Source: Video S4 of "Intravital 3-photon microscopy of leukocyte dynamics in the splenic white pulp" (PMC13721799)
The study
The authors build a platform that holds the surgically exposed spleen of a living, anaesthetised mouse steady, film immune cells deep in it with 3-photon microscopy (1,300 nm), and analyse how the cells move.

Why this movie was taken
It shows the behaviour analysis of lymphocytes in the white pulp. Fluorescent (tdTomato) lymphocytes were transferred into mice, in this study typically XCR1-venus mice, whose type 1 dendritic cells are fluorescent. Collagen is seen without label by second harmonic generation (SHG). The colours are not stated for this file; probably white is lymphocytes, green dendritic cells and magenta SHG. Images were denoised and corrected for autofluorescence and drift. Dots and lines mark tracked cells and their paths; dot and line colour (yellow, pink, blue) appears to give the behaviour cluster, computed from speed, turning angle and whole-track measurements, but no key is given. Single panel; stacks of 13 planes, 3 µm apart, every 30 s; clock in h:mm:ss, 0 to 45 min. Scale bar 25 µm.

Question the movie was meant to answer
How do individual lymphocytes move in the white pulp, and what kinds of movement can be told apart?

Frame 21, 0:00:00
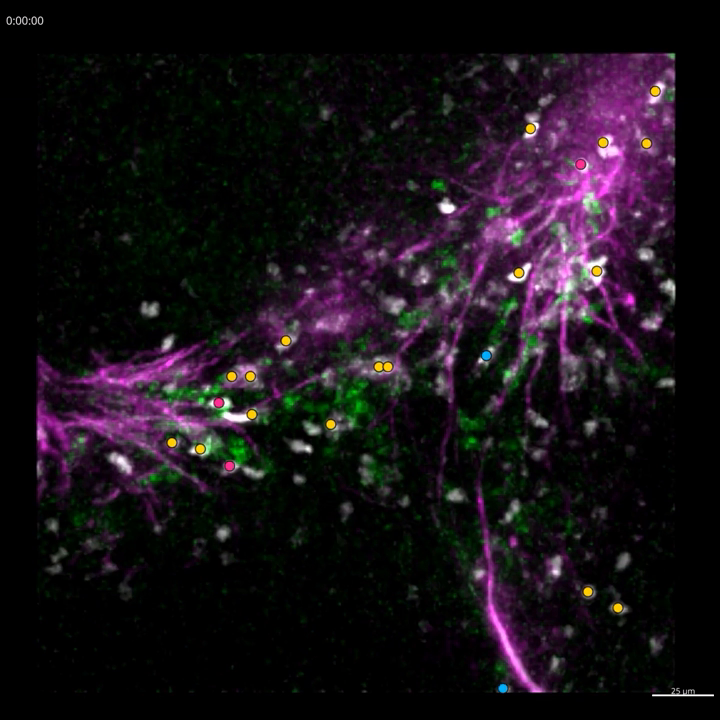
The white pulp is the spleen's lymphoid tissue, wrapped around small arteries. Lymphocytes arrive from the blood and crawl through it in search of antigen. From other work, T cells enter the spleen's T zones along perivascular tracks that lie on large collagen bundles and are coated by reticular cells expressing CCL19 and CCL21 (PMC7237890), and type 1 dendritic cells present antigen there, notably to CD8 T cells. The movie asks whether transferred lymphocytes roam, move directionally or linger, and whether these modes can be separated. The file's opening card names the signals as ubiTomato lymphocytes, XCR1 dendritic cells and SHG collagen, and the three track classes as directed, crawling and sessile.

At this first time point the lymphocytes are scattered singly, densest along the band of tissue containing two fanning collagen bundles, which probably belong to arterial walls or trabeculae. The XCR1 dendritic cells lie in the same band, several directly beside lymphocytes, but overlap in one image cannot show contact that lasts. One lymphocyte near the left bundle is drawn out to roughly 15 µm, as a crawling cell would be, while many others are compact, consistent with pausing or with being seen end-on. The dark regions are not empty; unlabelled host cells presumably fill them, and they could be follicle or red pulp. No paths exist yet, so the class marks already on some cells were assigned from movement still to come.

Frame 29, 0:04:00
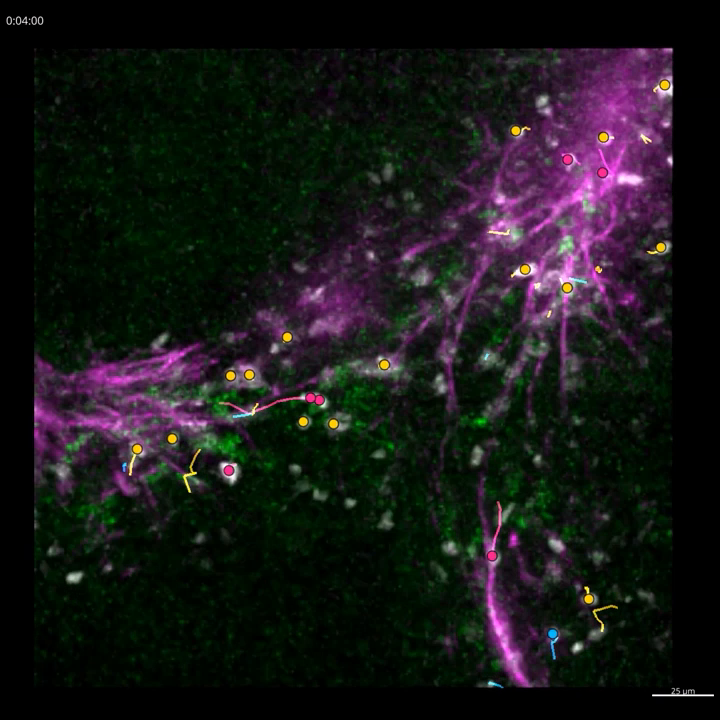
The lymphocytes now show sharply different motility in the same tissue. One cell beside the left collagen bundle sets off after about 30 s, turns once and covers roughly 35 µm in three minutes, then nearly stops among dendritic cells. That is about 12 µm/min, typical of T cells in lymph nodes, where averages above 10 µm/min are reported (PMC4865483). Its path meets another tracked cell's at the turn and it ends beside a second marked cell, so an identity swap is possible.

A second cell runs beside the long straight fibre for over 20 µm in two minutes, as expected if the stroma on the collagen guides it, though one path cannot prove this.

Other lymphocytes hold position, including an adjacent pair by the left bundle, while a few zigzag over short distances. Lingering could mean antigen scanning, adhesion or low motility. A nearly stationary cell already carries the directed mark of the fast ones, so the class does not report speed over these few minutes alone.

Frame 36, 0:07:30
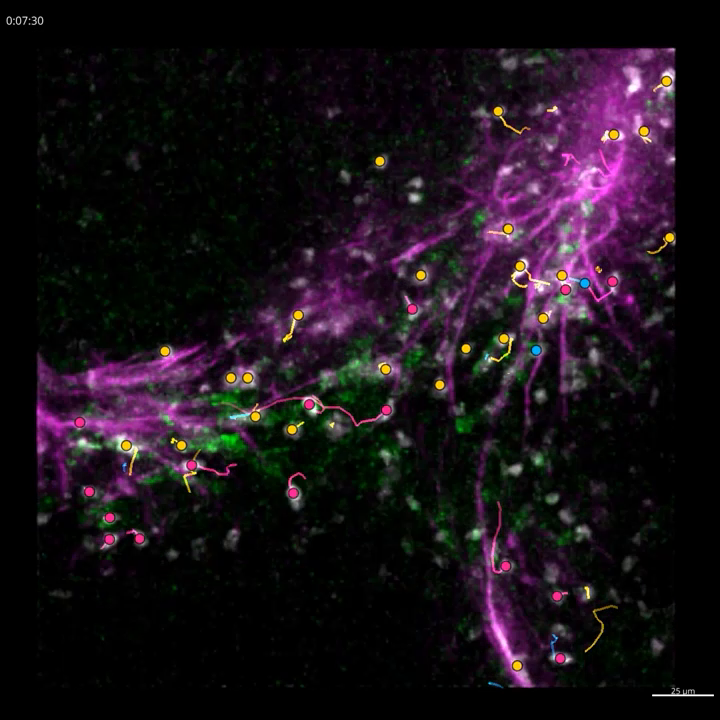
The lymphocytes are switching between running and pausing, so the earlier differences between cells were partly differences in phase. The compact cell below the left bundle, nearly still before, now travels about 15 µm toward the collagen, fastest before 0:06:00 and slowing beside probable dendritic cells. This supports the earlier reading that its cluster reflects more than momentary speed.

Where two tracked lymphocytes had met, one now stays while the other leaves at roughly 10 µm/min with a brief pause. They overlapped, so which cell left is uncertain.

The fibre-following cell slows and turns off its fibre, so any stromal guidance is loose and leaves room for exploration. The pair by the left bundle holds position, now for over seven minutes, suggesting adhesion, prolonged scanning or low motility. The probable dendritic-cell patches stay broadly in place, as expected of slow cells surveyed by moving lymphocytes. Newly marked cells below the left bundle may have changed depth or simply become trackable.

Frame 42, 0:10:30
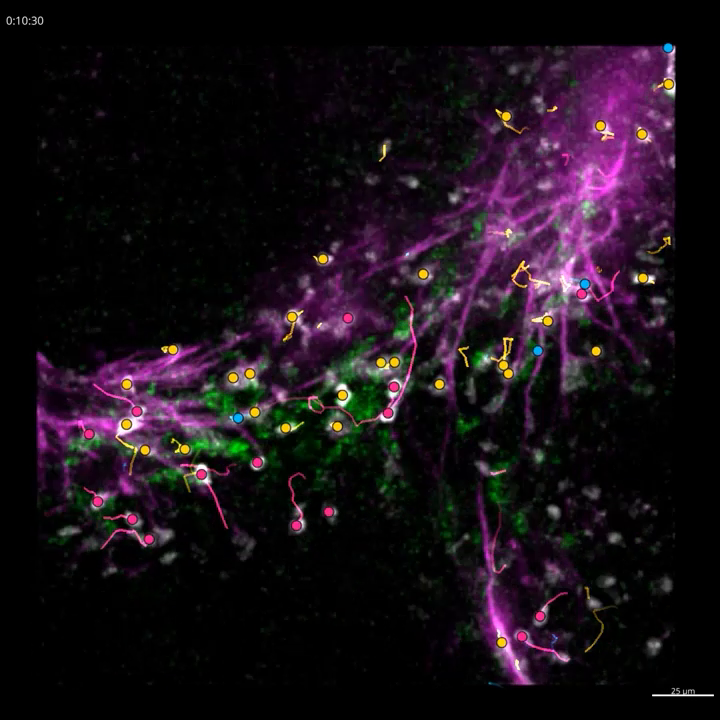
Several lymphocytes now make long, persistent runs away from thick collagen. One crosses dendritic-cell territory between the two bundles on a gently curved path, about 35-40 µm in 2.5 minutes (roughly 14 µm/min), until it overlaps the earlier runner, which has barely moved. Within 30 s the two separate by about 10 µm, so this is probably a brief encounter or crossing at different depths rather than lasting adhesion; identities could have swapped. Visible collagen is evidently not required for a run, though fine stromal strands that SHG misses could still guide it.

Another cell runs almost straight toward the left bundle at about 10 µm/min. Two others approach the long fibre more slowly, without a common heading that would suggest one strong attractant.

The compact cell below the left bundle reaches the collagen and nearly stops, another run-to-pause switch. The adjacent pair holds past ten minutes, outlasting these pauses. Most current runners belong to the directed class, including slow starters that have since moved, as expected if cells are classed on their whole tracks.

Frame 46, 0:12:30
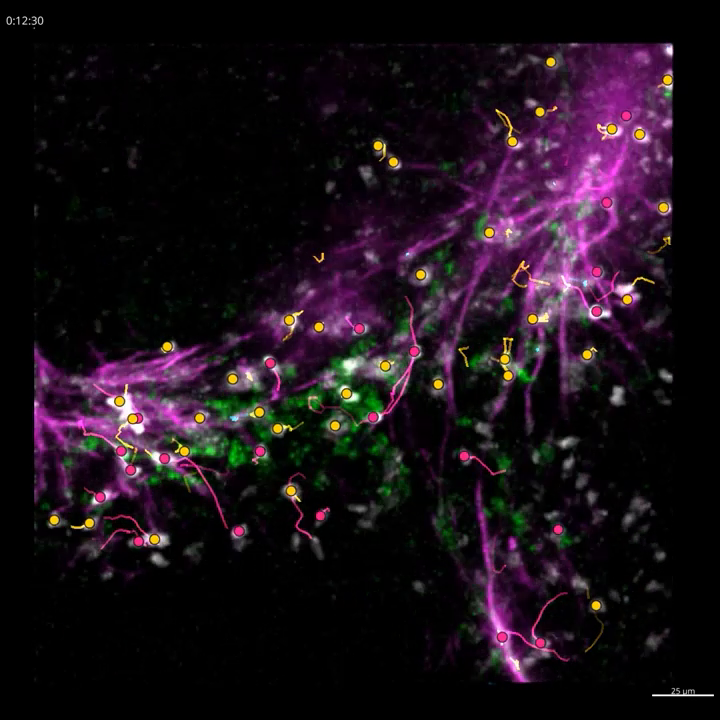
After the brief encounter, one of the two overlapping lymphocytes leaves along the route by which a runner arrived, in reverse. It covers about 17 µm at a steady 8-9 µm/min while its partner shifts only about 5 µm. Either the runner turned back or the other cell took the same corridor; the overlap leaves identity uncertain. Two-way use supports a preferred path, perhaps a fine stromal strand, more than a one-way chemoattractant gradient, though a single case could be chance.

Arrival at collagen has no single outcome. One cell reaches the long fibre within a minute and nearly stops, whereas its neighbour veers off before reaching it. At the left bundle a lymphocyte slides about 7 µm to join two others, and all three then linger, possibly at a shared adhesive or antigen-presenting site, though depth overlap could mimic contact. The rare sessile marks sit on tiny knotted paths, but they come and go, so some may be broken detections of cells that are otherwise untracked.

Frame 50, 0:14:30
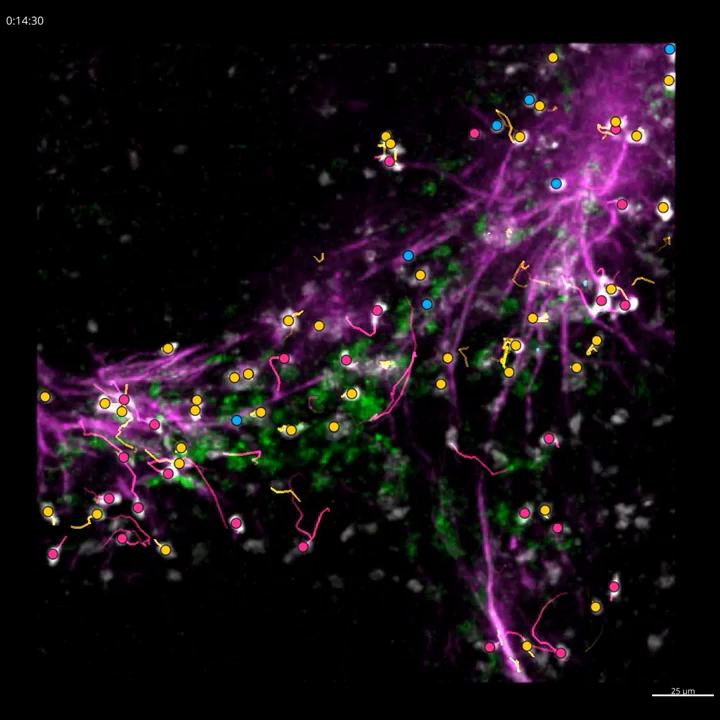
The lymphocytes gather and disperse within minutes, which favours transient encounters over fixed clusters. The trio at the left bundle breaks up, so its lingering was brief: one bright lymphocyte leaves at about 8 µm/min toward others beside dendritic cells, while a newly tracked cell approaches the two that stay. Such turnover with a few persistent members would suit local adhesion or antigen scanning.

At the right bundle three lymphocytes shift 6-12 µm and come within about a cell diameter of one another. A shared stromal corridor could bring them together, as could an attractive site; overlap in depth remains possible.

Elsewhere, a runner crosses dendritic-cell territory toward the left bundle at roughly 10 µm/min, while another descends away from its collagen at about 8 µm/min. The cell that stopped at the long fibre creeps across it, so collagen slowed it without trapping it. Sessile marks now sit on several nearly stationary cells, though their tracks are short.

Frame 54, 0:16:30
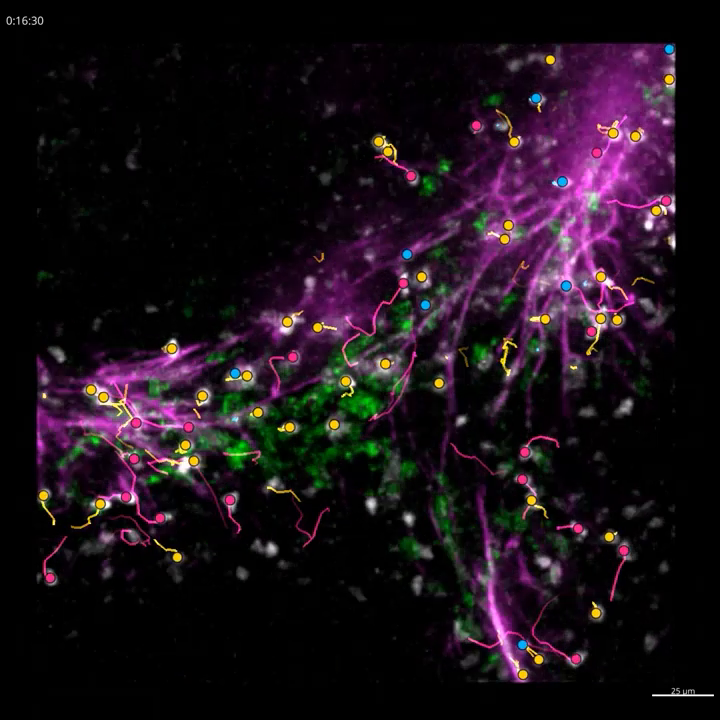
The lymphocytes keep exchanging neighbours, yet some hold their place throughout. At the left bundle, the two cells left from the recent trio shift together by about 6-9 µm while a neighbour moves the opposite way; they may be bound to each other or sharing a stromal path. The adjacent pair watched since the start behaves differently: both cells remain within about 2 µm of their first positions after more than 16 minutes, and one now carries a sessile mark although its behaviour has not changed. Their signal is dim, so poorly motile or resident autofluorescent cells are as likely as prolonged scanning.

Below the right bundle, two lymphocytes converge, become hard to resolve, then separate by about 9 µm within two minutes, so this is at most a brief contact, and an identity swap is possible. The group at the right bundle rearranges and probably gains a lymphocyte from below, consistent with turnover at a shared site.

Between the bundles, one lymphocyte advances about 15 µm while another turns sharply onto its earlier path. This adds to the evidence for shared corridors, although their tracks merge. Near the far edge, a runner crosses collagen, slowing from about 14 to 7 µm/min as it nears another lymphocyte.

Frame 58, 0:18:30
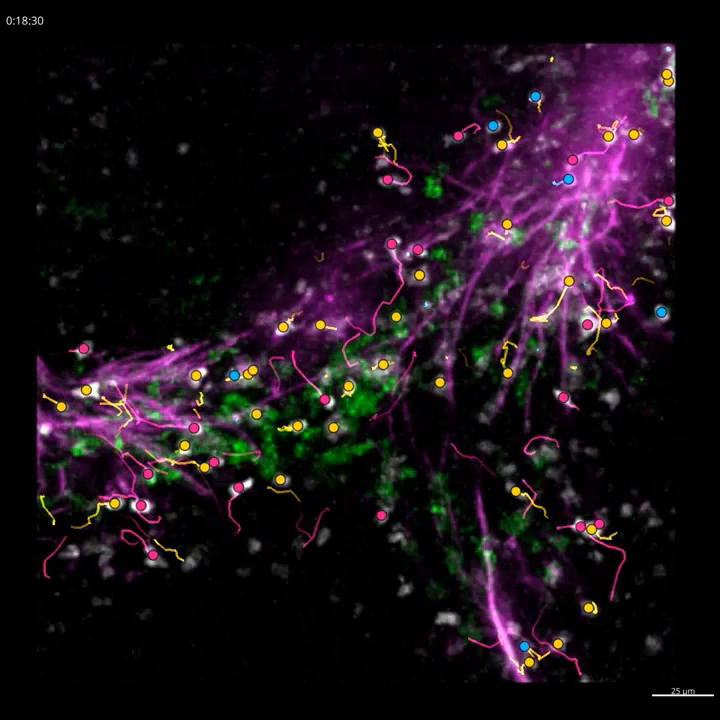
The lymphocytes are crossing collagen and dendritic-cell territory in both directions, so neither marks a boundary or a fixed destination. One cell leaves the collagen between the bundles and runs about 20 µm in two minutes into the densest dendritic-cell area. A corridor runner continues about 17 µm the opposite way, across the collagen, and another lymphocyte makes a U-turn beside a dendritic-cell patch. Such sharp reversals suggest that local cues or intrinsic repolarisation steer these cells.

Below the right bundle, three tracked lymphocytes converge to within about 8 µm as a runner curves toward them, away from thick collagen. A shared strand or local signal could gather them, though so could chance.

Beneath the left bundle, a lymphocyte stretches toward the collagen, consistent with polarised crawling. The two cells that had travelled together there are now one bright patch with a single mark, so their association is unresolved. The long-watched adjacent pair still holds its place, one of its cells marked sessile, and at least one other sessile cell barely moves, in keeping with confinement.

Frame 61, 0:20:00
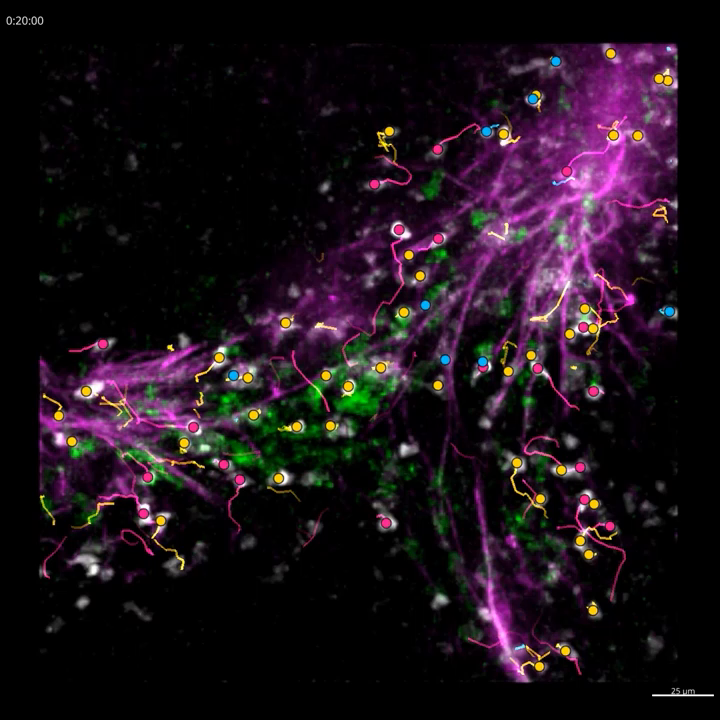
The lymphocytes are dispersing again. The three that had converged below the right bundle spread apart within 90 s: one mark shifts about 11 µm back toward the bundle, while others move sideways or away. That makes their meeting another brief encounter and argues against a lasting attractive site, though identities are uncertain.

A nearby lymphocyte runs about 15 µm toward the fanning collagen at roughly 10 µm/min, while another leaves the far side of that bundle for the dark tissue at about 7 µm/min. The dark region is therefore open to crawling cells. The corridor runner slows to about 4-5 µm/min after crossing the collagen and looks bright and compact, another probable run-to-slow switch.

Sessile marks appear and vanish between neighbouring time points, and one lands on the same bright patch as a directed mark. Some of that class may therefore be fragmented tracks or cells stacked in depth rather than confined cells.

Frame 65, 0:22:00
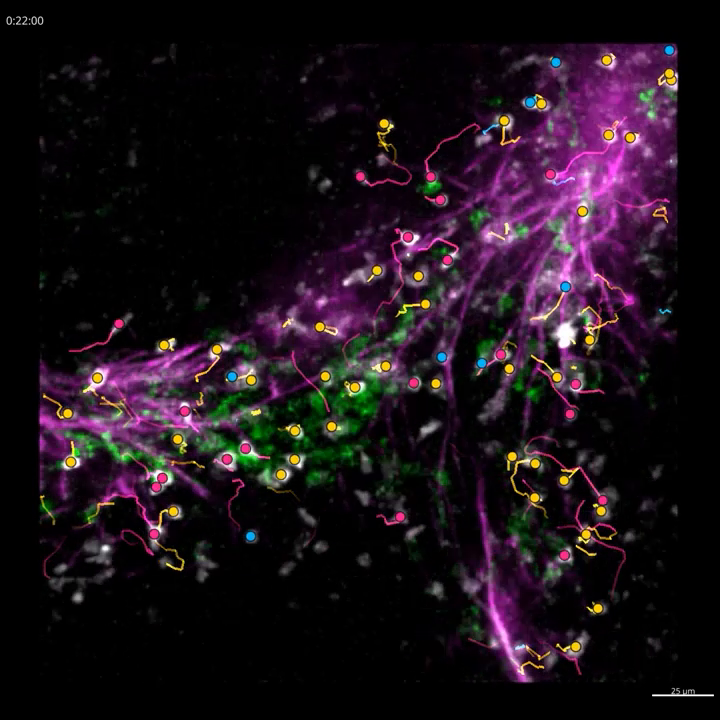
The lymphocytes keep switching from running to slow local movement, in one case beside a probable dendritic cell. A runner that left the upper collagen fans curves toward an isolated dendritic-cell patch and slows from about 12 to 3-4 µm/min next to it, while another lymphocyte sits on the patch's opposite side. This could be the start of scanning, but one coincidence in depth cannot show contact. The former corridor runner stays slow, moving only about 5 µm in two minutes, so its slowdown is sustained.

Speed is not lost across all dendritic-cell territory: another lymphocyte crosses it toward the left bundle at roughly 10 µm/min. Beyond that bundle, a cell pushes farther into the dark tissue, confirming that it is passable.

At the right bundle, a crowded group of marked cells gives way to an intense, unmarked patch. Lymphocytes probably gathered or stacked in depth, or a bright cell rounded up; the tracks cannot tell which. Beneath the left bundle, one marked patch becomes two marked cells, so single marks can hide neighbours.

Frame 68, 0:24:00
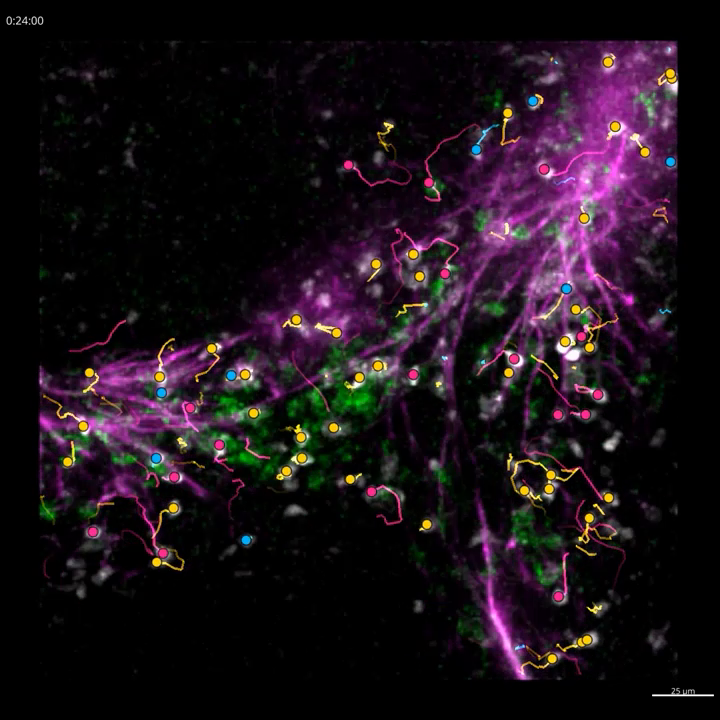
The lymphocytes turn and regroup within about two minutes, again without a shared heading. In the dark tissue between the bundles, one makes a U-turn, covering about 20 µm at 9-12 µm/min, consistent with repolarisation rather than steady guidance. Another runs nearly straight for about 17 µm alongside a probable dendritic-cell patch near the long fibre and slows only at the end, so passing such a patch need not stop a cell.

Below the right bundle, two lymphocytes approach to about 5 µm, briefly share one mark, then resolve again, with a third within about 10 µm. Such regrouping would suit a local attraction or crossing corridors, but chance remains possible.

At the right bundle, the intense patch stretches into two lobes, favouring two or more close lymphocytes over one rounded cell. At the isolated dendritic-cell patch, the two lymphocyte marks converge into one; this fits continued scanning, but the overlap hides who stayed.

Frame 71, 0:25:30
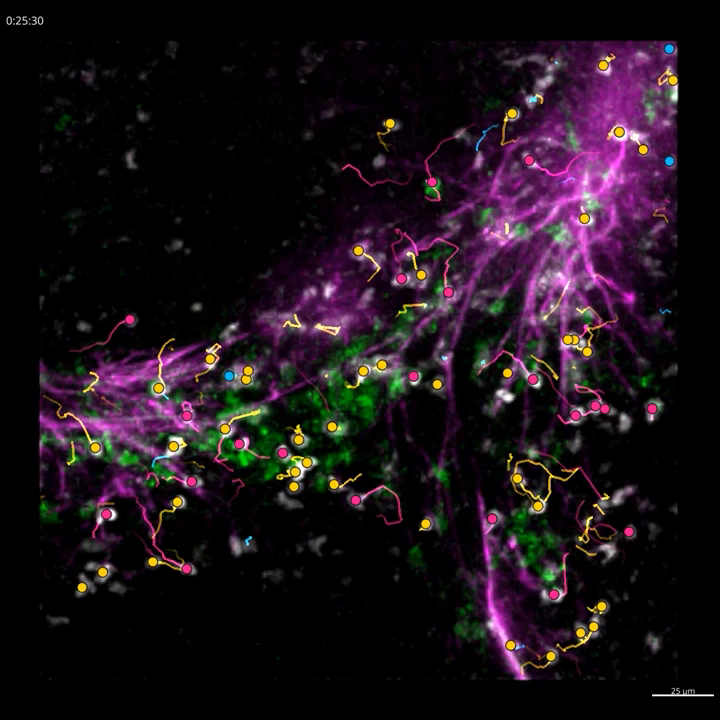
The lymphocytes again show how differently they behave near dendritic cells. At the isolated dendritic-cell patch, a marked cell shifts by only about 1 µm, and a lymphocyte has now stayed there for roughly 3.5 minutes, which strengthens the case for scanning, though contact in depth is unproven. Below the right bundle, another slips past a smaller patch and speeds up from about 5 to 13 µm/min, a pause-to-run switch.

The nearby trio does not scatter: its members drift the same way by about 4-7 µm, two ending within 4 µm of each other. My earlier case against a lasting attractive influence there now looks too strong, although a shared corridor would also fit. At the right bundle, the intense patch fades while three marks remain, consistent with stacked cells moving apart in depth.

One lymphocyte follows the long fibre for about 7 µm in a minute, another short hint of guidance. The earlier U-turning cell slows to about 5 µm/min. Below the left bundle, two cells that had nearly overlapped separate to about 14 µm, another brief encounter.

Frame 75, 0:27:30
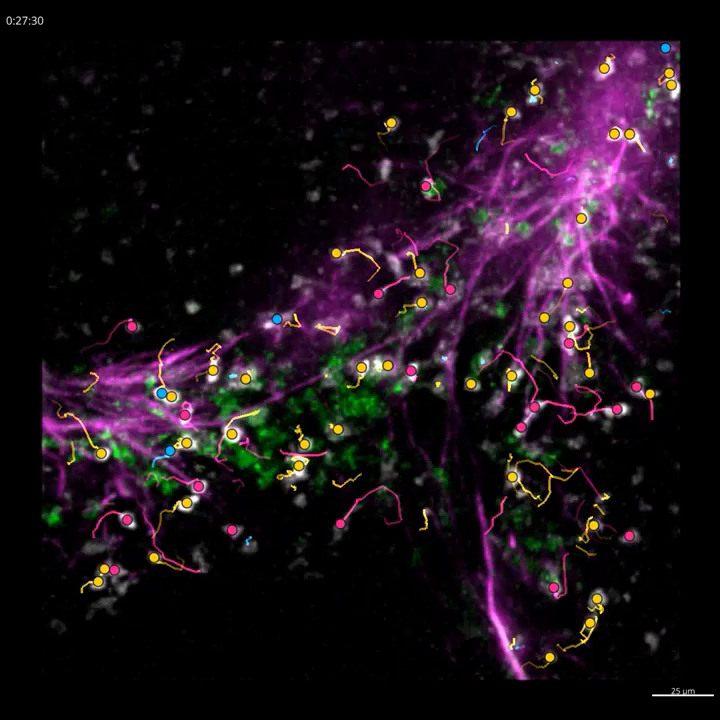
The lymphocytes trade neighbours again below the right bundle. One of the trio leaves at up to about 14 µm/min, while another descends from the fanning collagen at roughly 10 µm/min. They come within about 7 µm, then separate, with the first ending on the second's path. This revises my last note: the trio did not stay together, so a shared corridor with changing partners fits better than a lasting attraction, though identities could have swapped.

Near the collagen between the bundles, a nearly still lymphocyte accelerates from about 2-3 to 10 µm/min, a pause-to-run switch. Another crosses dense dendritic-cell territory almost straight, about 17 µm in 90 s, past slow lymphocytes, so proximity alone does not arrest a cell. By contrast, a lymphocyte has stayed by the isolated dendritic-cell patch for about 5.5 minutes, strengthening the scanning reading, with contact still unproven.

At the right bundle, two bright lymphocytes resolve about 7 µm apart as a third moves away.

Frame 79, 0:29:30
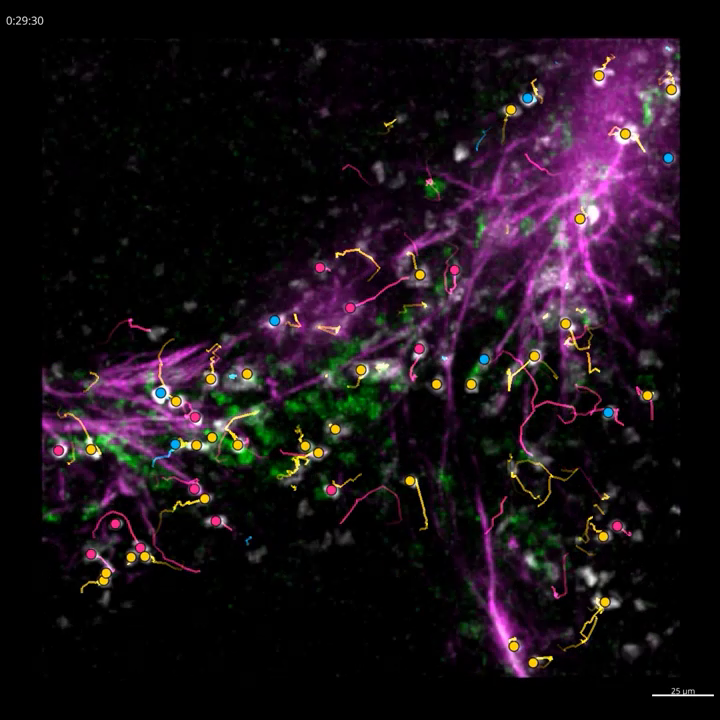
The lymphocytes keep exchanging partners, now most visibly beneath the left bundle. One curves about 12 µm toward two others, peaking near 10 µm/min and slowing as all three come within about 5 µm of each other. Meanwhile a neighbour leaves a second small group by roughly 11 µm, so local clustering persists while membership turns over.

Within dense dendritic-cell territory, two lymphocytes close from about 9 to 3 µm and begin to part within 30 s, another passing encounter. Between the bundles, one U-turns and retraces about 8 µm alongside its own path, which fits repolarisation within a two-way corridor.

At the isolated dendritic-cell patch, the lingering lymphocyte loses its mark after 0:27:30, and a faint lymphocyte then lies just off the patch, so it may have left; residence is supported only for about 5.5 minutes. At the right bundle, the lower of the two resolved lymphocytes also loses its mark while the upper one hardly moves. About 45 µm away, by that bundle's trunk, a bright lymphocyte appears beside a nearly stationary one from 0:29:00, probably arriving from another depth.

